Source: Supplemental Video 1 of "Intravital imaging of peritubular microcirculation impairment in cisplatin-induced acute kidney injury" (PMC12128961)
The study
The authors expose the left kidney of living, anaesthetised male mice and image it with a video-rate laser scanning confocal microscope. They study blood flow in the peritubular capillaries, the small vessels around the kidney tubules, after a high dose of cisplatin (20 mg/kg, intraperitoneal), a chemotherapy drug toxic to the kidney.

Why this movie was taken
It is the fluorescence angiography part of the study. FITC-dextran (2,000 kDa, green), which marks the vessels, is injected through a tail vein catheter into C57BL/6N mice, with recording from the start of injection. Five labelled panels show PBS control (top left), and 24 h (top middle), 48 h (bottom left), 72 h (bottom middle) and 96 h (bottom right) after cisplatin. The Cis48h panel is blank in the first frame. The video description does not say what the red signal is; the paper mentions tubule autofluorescence. The printed clock runs from 0 to 29.599 s. No scale bar is visible in the frames supplied.

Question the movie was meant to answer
How does injected dextran fill the peritubular capillaries over time in each group, and does this differ with time after cisplatin?

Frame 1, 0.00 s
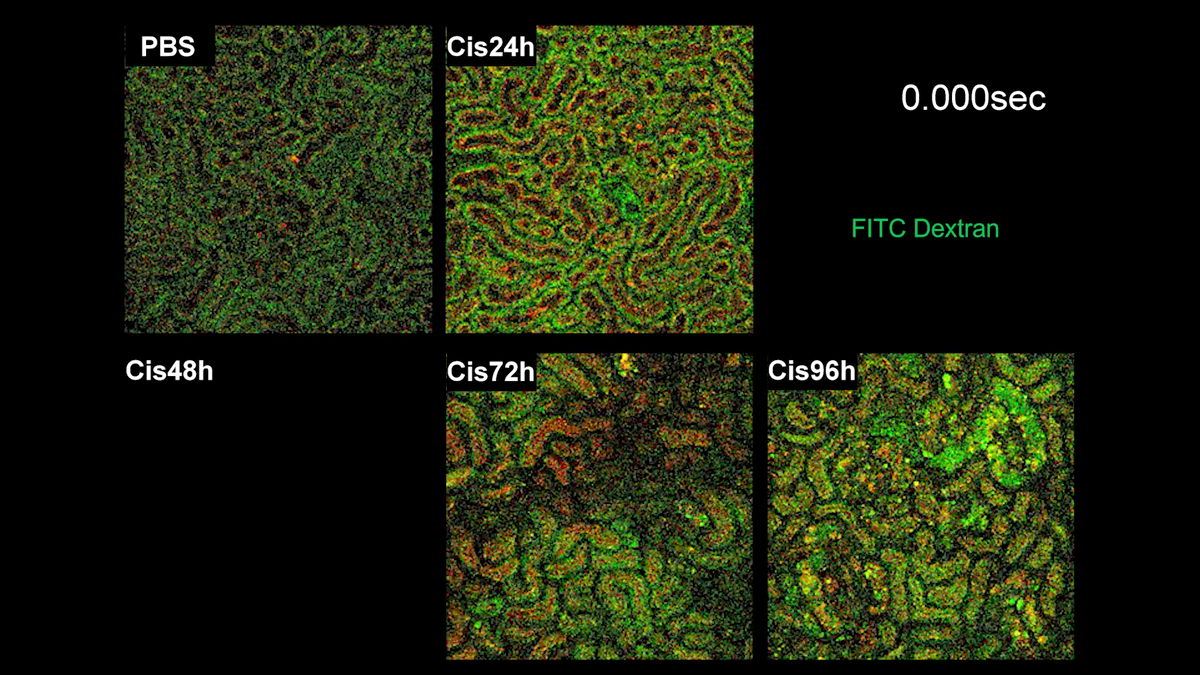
The outer kidney cortex consists here of coiled tubules, probably mostly proximal, with peritubular capillaries threaded through the narrow spaces between them. Blood reaches these capillaries only after passing through a glomerulus and its efferent arteriole; they nourish the epithelium and carry away what it reabsorbs. Dextran of 2,000 kDa is too large for normal glomerular filtration, so it should stay in plasma, and its arrival and spread will report perfusion. Proximal cells take up cisplatin and are its main target, so the test is whether capillary filling changes as injury develops.

At the start of injection, the spaces between tubules remain mostly dark in the four visible groups, with no filled capillary network. The signal already outlining the tubules is therefore probably autofluorescence, and its differing strength between groups cannot be read as blood flow. At 24 h the tubules still form orderly walls around dark, open lumens. At 72 and 96 h many profiles look filled in, and bright granules and clumps, most abundant at 96 h, suggest swollen or shed epithelium, casts or lysosomal material. The intense patches around one large tubule at 96 h could be autofluorescence or dye already present. The blank 48 h panel gives no information about perfusion yet.

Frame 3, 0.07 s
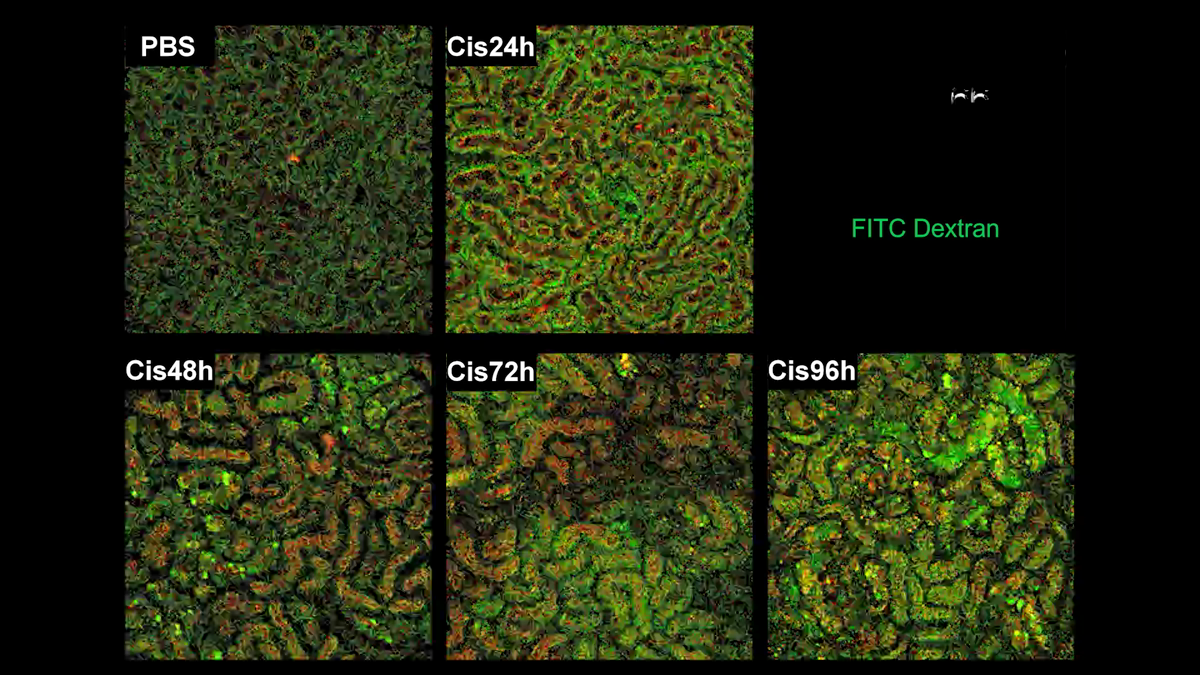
The peritubular capillaries have not begun to fill in any group: the spaces between tubules remain dark, and no branching vessel pattern has appeared. That is expected after 0.07 s, since dextran from the tail vein must pass through the right heart, lungs and left heart before it reaches the renal artery, which takes seconds rather than a fraction of one.

The 48 h kidney now comes into view, but this is its recording appearing, not dye arriving. Its tubules already look more like those at 72 and 96 h than at 24 h: many profiles appear filled in, with few clear open lumens, and bright clumps gather in patches while neighbouring tubules look more uniform. Injury therefore seems patchy by 48 h. The clumps, present before any vessel fills, are probably autofluorescent lysosomal material or cell debris. Small texture differences in the other groups reflect video compression, so these panels serve as the pre-dye baseline.

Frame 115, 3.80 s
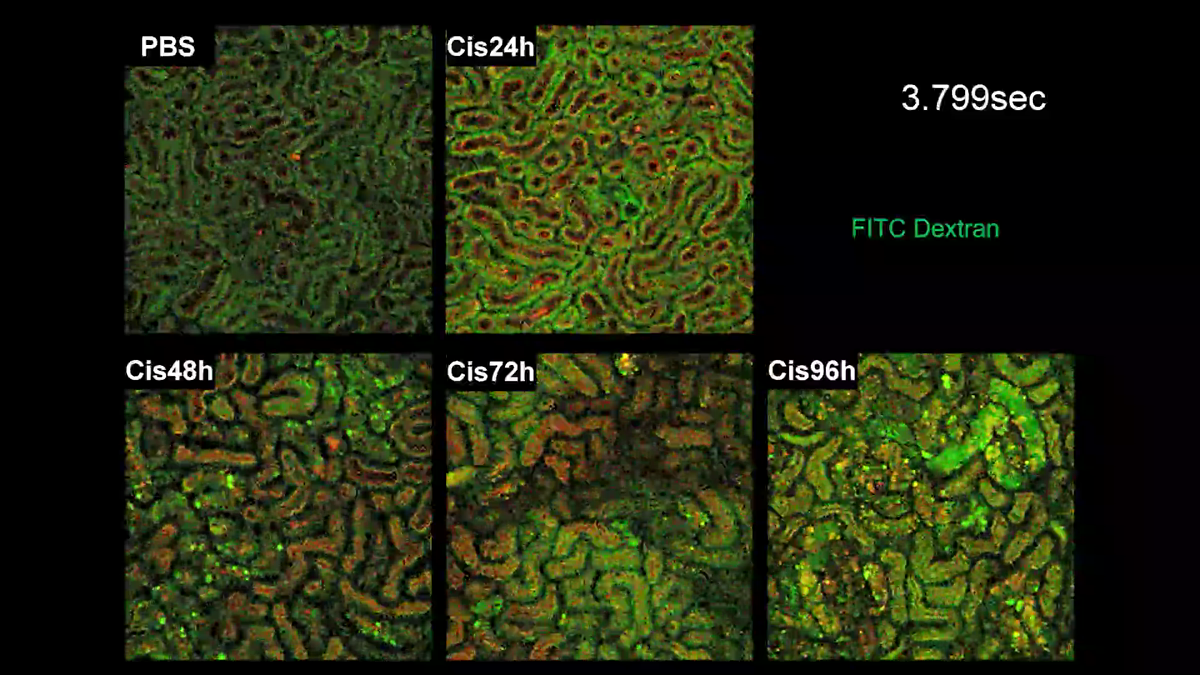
The injected dextran has still not visibly reached the peritubular capillaries in any group: the gaps between tubules stay dark through 3.8 s. Because PBS is unfilled too, the wait cannot be blamed on cisplatin. It probably reflects the catheter's dead volume plus transit through the heart and lungs, so comparisons of filling should start from first arrival in each kidney.

The tubules, now better resolved as compression noise clears, support the earlier reading of injury. PBS and 24 h tubules keep open lumens within continuous epithelial walls, whereas many at 48, 72 and 96 h still look filled in, consistent with swollen epithelium or luminal debris. The bright clumps at 48 and 96 h, and the intense patches around the large tubule at 96 h, hold their places without spreading. That argues against them being the incoming bolus and favours autofluorescent or retained material. The dim band at 72 h cannot yet be called poor perfusion, since uneven focal depth could also darken it.

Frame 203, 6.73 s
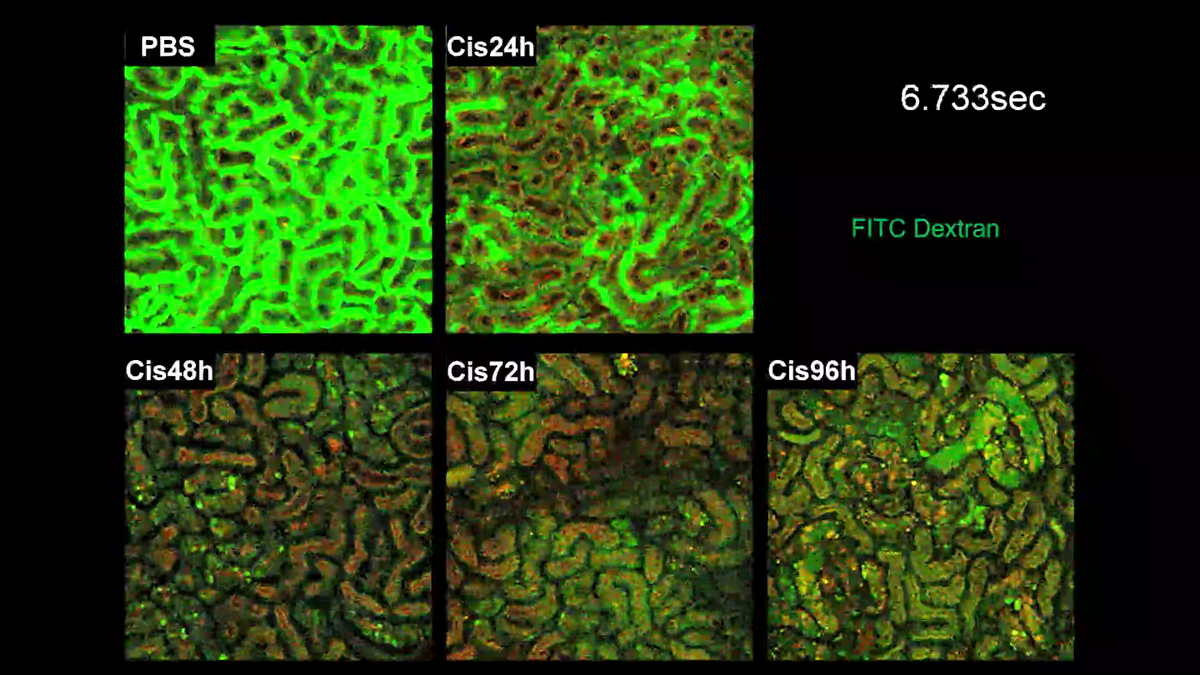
The dextran bolus has reached the peritubular capillaries of the PBS kidney and, slightly later, the 24 h kidney. In PBS, plasma dye shows faintly at about 5.1 s, picks out separate branching stretches by 5.4 to 5.7 s and joins into an almost continuous mesh around the tubules by 6.7 s. Filling begins in scattered patches, probably because separate efferent arterioles feed neighbouring capillary territories that then interconnect. Tubule lumens stay dark, as expected if the dextran remains in plasma; saturated signal makes the capillaries look wider than they are.

At 24 h the first segments fill at about 5.8 s and remain patchy at 6.7 s, almost a second later. PBS was also patchy about half a second after its first dye, so this may be an early stage rather than lasting non-perfusion, although its early spread is already somewhat slower.

The 48, 72 and 96 h capillaries are still unfilled. Raised renal vascular resistance or reduced cardiac output could delay them, but so could injection timing, and arrival time alone cannot separate these.

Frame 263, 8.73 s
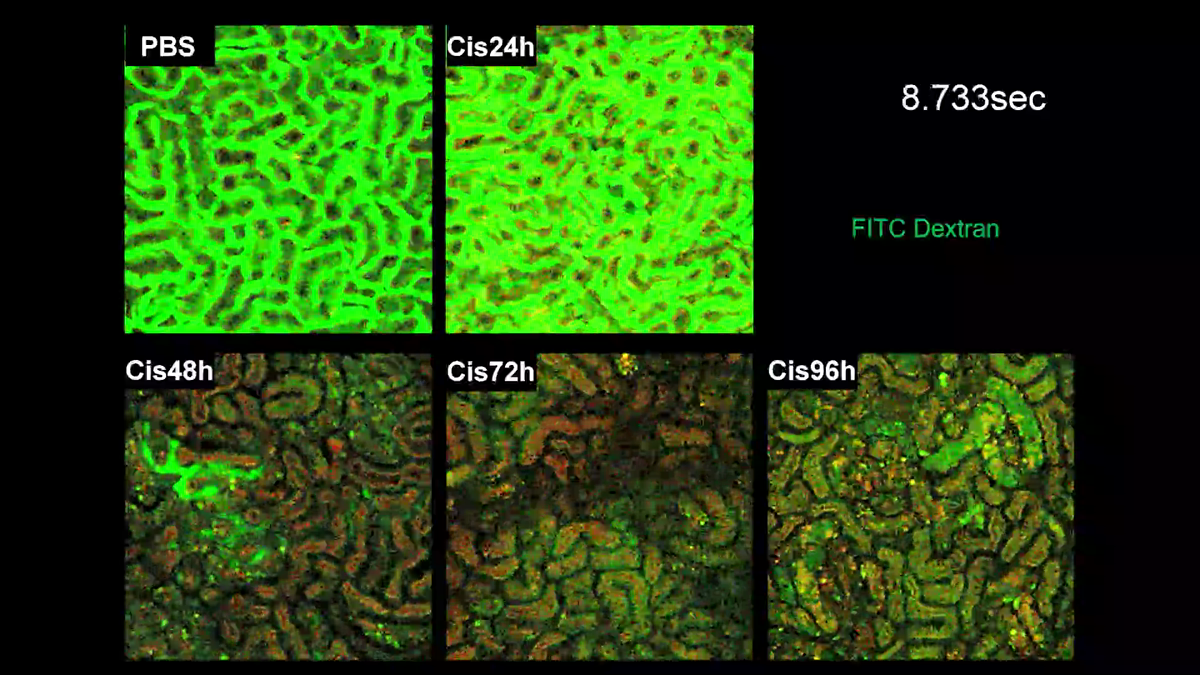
The 24 h kidney completes its capillary filling: dextran spreads from separate patches until they join by about 8.1 to 8.4 s, roughly 2.5 s after first arrival, against about 1.6 s in PBS. Its earlier patchiness was therefore a filling stage, not lasting non-perfusion. The glow over its epithelium is probably blur from saturated vessels, so it does not show leakage. In PBS the mesh stays complete but has thinned since its peak at about 7.5 s, probably as the bolus passes and dye dilutes into circulating plasma.

The 48 h kidney behaves differently. Dextran appears faintly at about 7.6 s, then brightens into one branching island around a few tubules, with a fainter patch beside it. A second after arrival, most of the field remains unfilled. Late injection could delay arrival but would not readily explain such restricted spread, so local resistance probably differs: constricted arterioles, swollen tubules compressing capillaries, or plugged vessels could each contribute. The 72 and 96 h capillaries are still unfilled.

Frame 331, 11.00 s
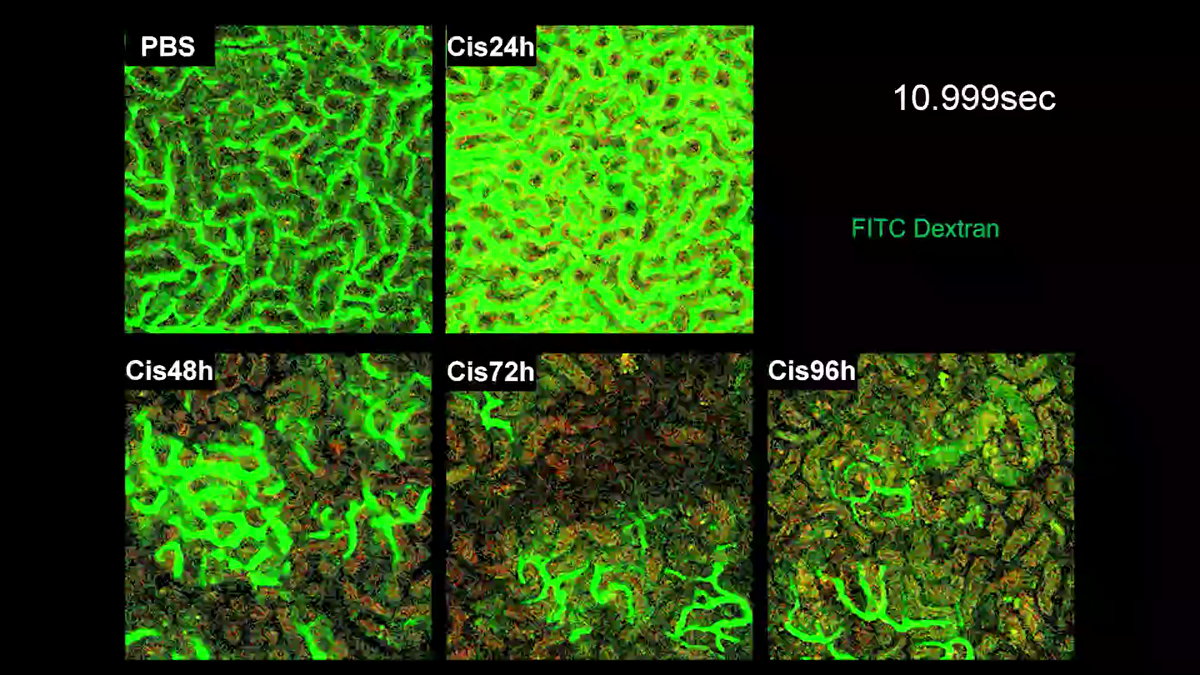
The injured kidneys are now filling from isolated entry points that are slow to join. At 48 h, dextran spreads outward from the first island into a mesh around neighbouring tubules, and separate islands appear from about 9.1 to 9.9 s. More than 3 s after arrival, broad areas between them remain unfilled, whereas PBS was nearly continuous in about 1.6 s. This strengthens the case for uneven local resistance: some feeding arterioles or capillary segments probably conduct well while others are constricted, compressed or plugged.

Dextran first reaches the 72 and 96 h capillaries at about 9.3 to 9.4 s, as single short segments, then extends into a few branching trees and loops, probably fields served by individual efferent arterioles. About 1.6 s after arrival, the time PBS needed to become nearly continuous, they occupy only scattered stretches, but may still be filling.

PBS capillaries narrow in outline as the bolus washes through. The 24 h network peaks at about 9 s and has begun to ease, more slowly than PBS did over the same time after its peak, which could mean slower clearance or simply more dye or detector gain.

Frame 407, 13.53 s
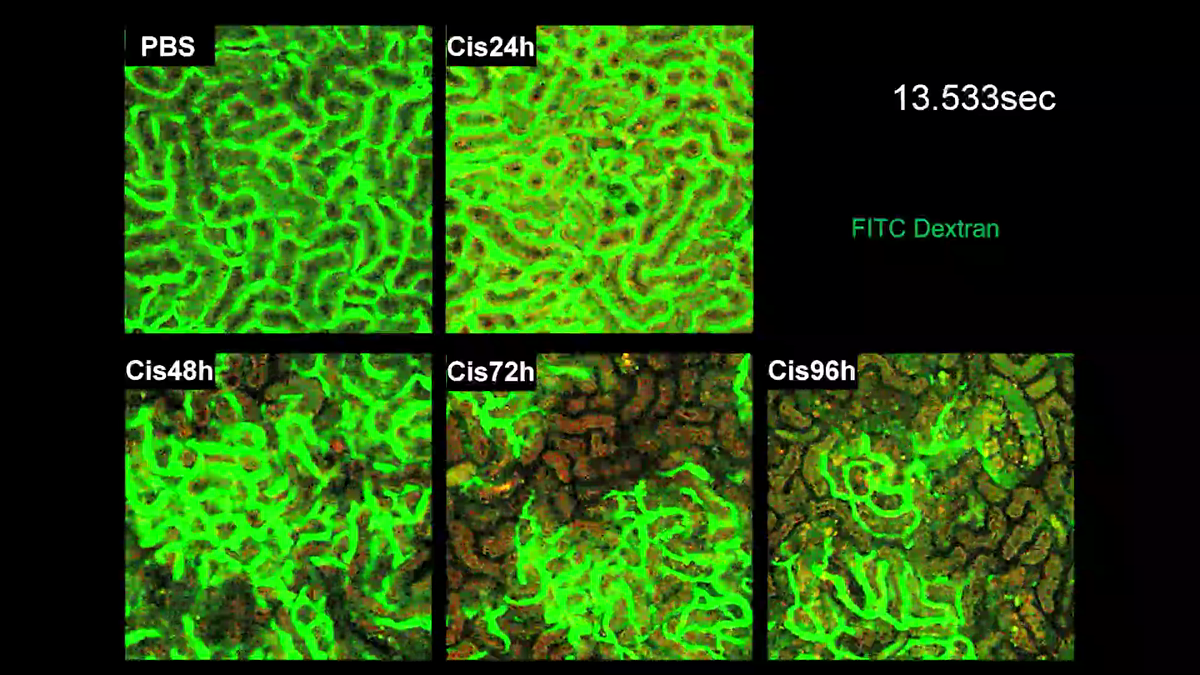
The injured kidneys keep recruiting capillaries, but slowly and unevenly. At 48 h the separate islands extend and largely join, leaving unfilled pockets nearly 6 s after first arrival; many capillaries there are therefore delayed rather than permanently blocked. At 72 h individual trees branch into a dense mesh on one side of the field, while a broad band stays unfilled. Tubules in that band are now clearly outlined by dark gaps, so poor focus no longer readily explains it: its capillaries are receiving little dye. At 96 h dextran encircles a few tubules and fills one more territory, but most of the field remains dark about 4 s after arrival. Sharp borders between served and unserved territories suggest resistance in individual feeding arterioles or local capillary plugging, which this movie cannot separate.

The 24 h network loses saturation as its bolus washes through, revealing epithelium and lumens again, so washout does occur there. PBS capillaries reach their low point at about 11 to 12 s and then brighten modestly, probably as dye recirculates.

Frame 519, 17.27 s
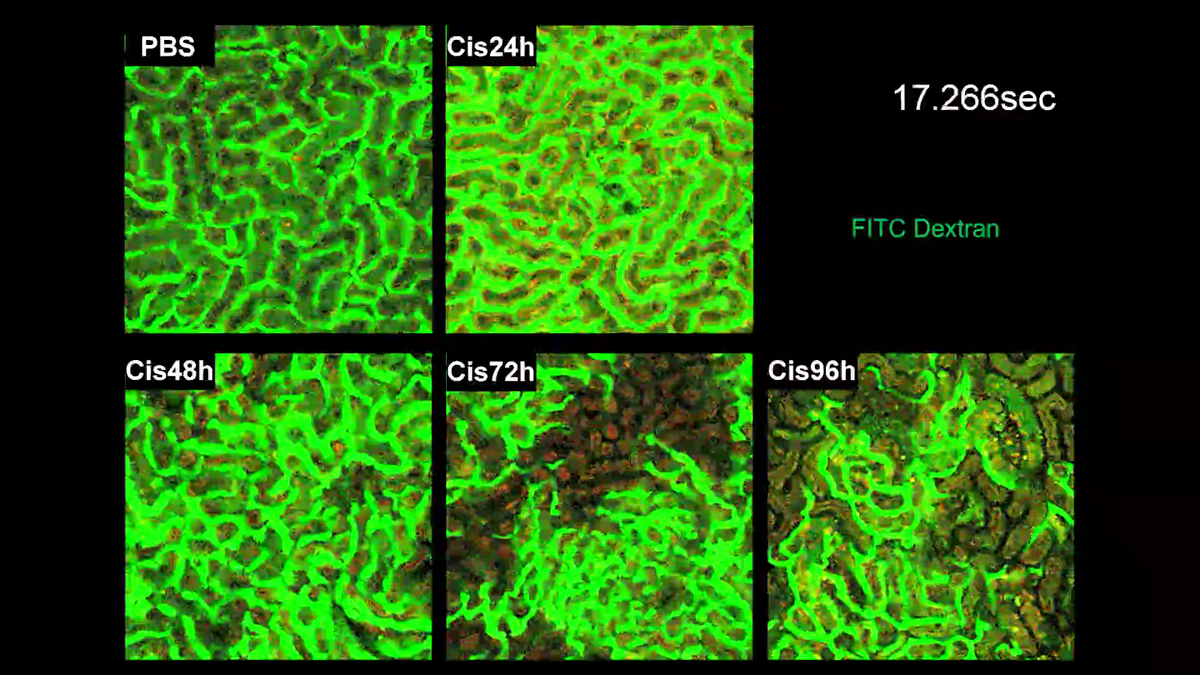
The 48 h kidney has now recruited most of its late capillaries. Dextran enters the unfilled pockets between about 14 and 17 s, leaving an almost continuous mesh with only small gaps about 10 s after first arrival, against about 1.6 s in PBS. Most of its capillaries are therefore open but slow to receive plasma, which favours high inflow resistance or temporary obstruction over fixed blockage.

At 72 h dextran extends along the edges of the unserved band, but its core and a neighbouring pocket remain unfilled nearly 8 s after arrival. Tubules in the band change from elongated to rounder profiles between about 13.5 and 15 s, too fast for remodelling, so the optical section has shifted; some apparent gain or loss of vessels reflects depth. The band is unfilled in both sections, which makes the defect more convincing. At 96 h the separate territories lengthen and partly connect, yet a large adjoining area stays unfilled. Those tubules are at least severely delayed; permanent non-perfusion cannot yet be concluded.

PBS capillaries pass a second, smaller maximum at about 14 s and ease again, while the 24 h network reaches its low point at about 14.5 s and starts to brighten. Both second rises probably reflect recirculating dye, arriving later at 24 h.

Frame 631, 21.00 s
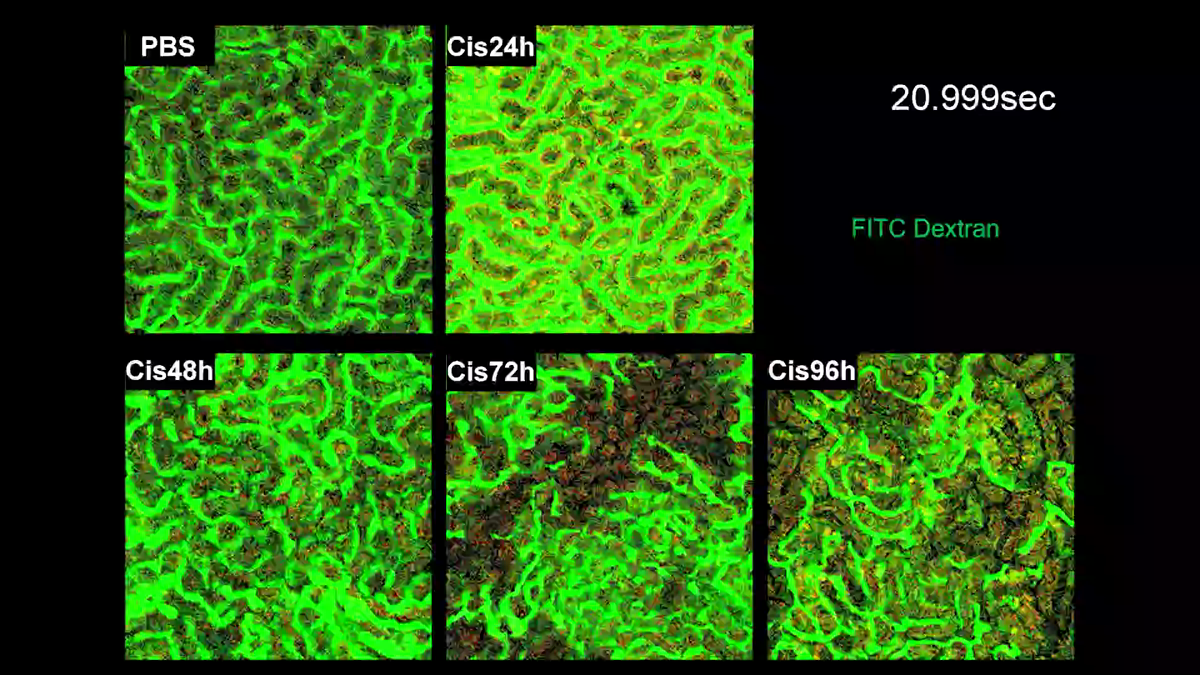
The injured kidneys have moved from recruiting capillaries to mostly holding the pattern they established, with slow additions at the margins. At 48 h the last small pockets receive dextran while the mesh as a whole begins to ease from its maximum at about 17 s, its vessels narrowing and the gaps between them clearer. Because tubule autofluorescence stays steady, this is unlikely to be bleaching or lost focus; the bolus peak is probably starting to pass, so these late-filled capillaries carry flow through rather than merely trapping dye.

At 72 h the core of the band and its neighbouring pocket still receive almost no dextran, nearly 12 s after first arrival, although a vessel at the band's edge fills slowly around one tubule and the served mesh eases in signal. At 96 h a branch at the edge of the unserved area fills along its length, but most tubules there still lack surrounding dye. Supply through connected neighbours is therefore not rescuing these territories within this time, consistent with high local resistance or obstruction, although very slow flow clearly continues at their borders.

PBS capillaries remain filled, and the 24 h network brightens to a plateau by about 20 s.

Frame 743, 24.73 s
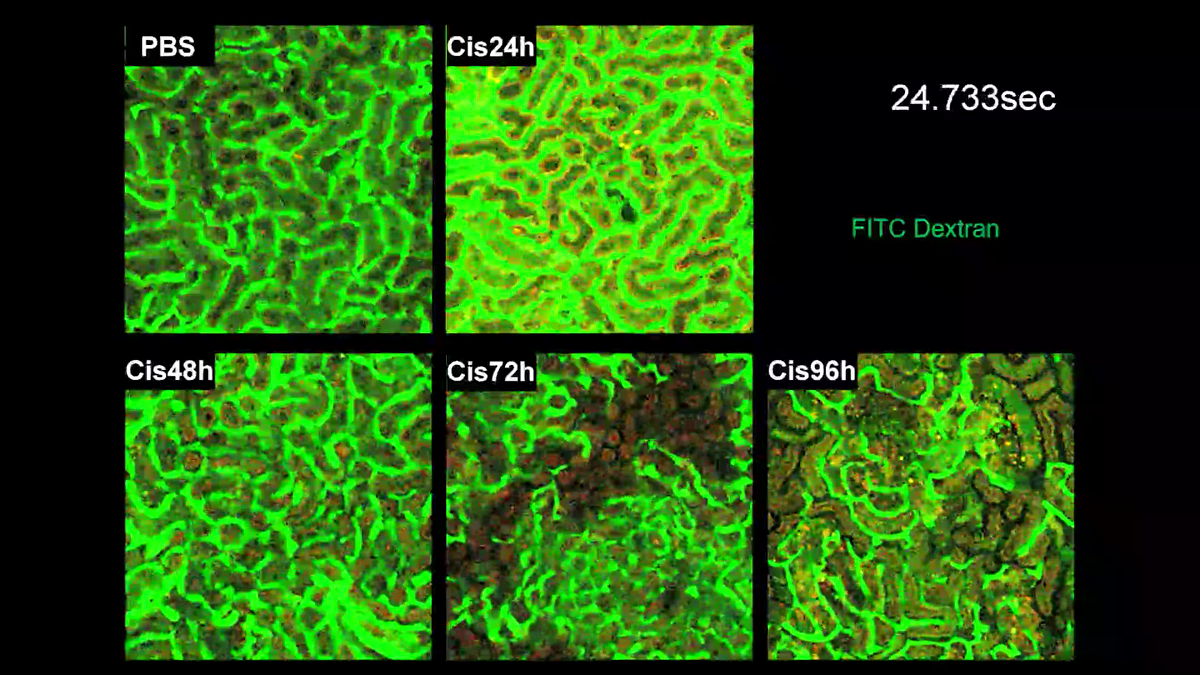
The capillary networks keep almost the same territories, but the dye inside them is still changing. At 48 h the easing that began after about 17 s slows and levels off by 24 s, with the mesh still almost continuous and autofluorescence unchanged. A fall without loss of territory supports flow through these late-filled vessels, since trapped dye should have held its level. By now dextran has probably mixed into circulating plasma, so a constant signal shows that a vessel holds labelled plasma, not how fast blood moves through it.

At 72 h the served mesh dims clearly while its vessels stay in place, consistent with bolus washout, though slow depth drift may add to it. The core of the unserved band stays dark about 15 s after first arrival; a vessel along its edge extends a little further around a tubule, so recruitment there is slow but not zero. At 96 h tubules in the unserved area keep dark gaps around them while neighbouring capillaries hold dye, with only minor additions at the edges. These tubules lack effective plasma delivery on this timescale, consistent with high inflow resistance, compression or plugging.

PBS and 24 h networks stay complete and nearly steady.

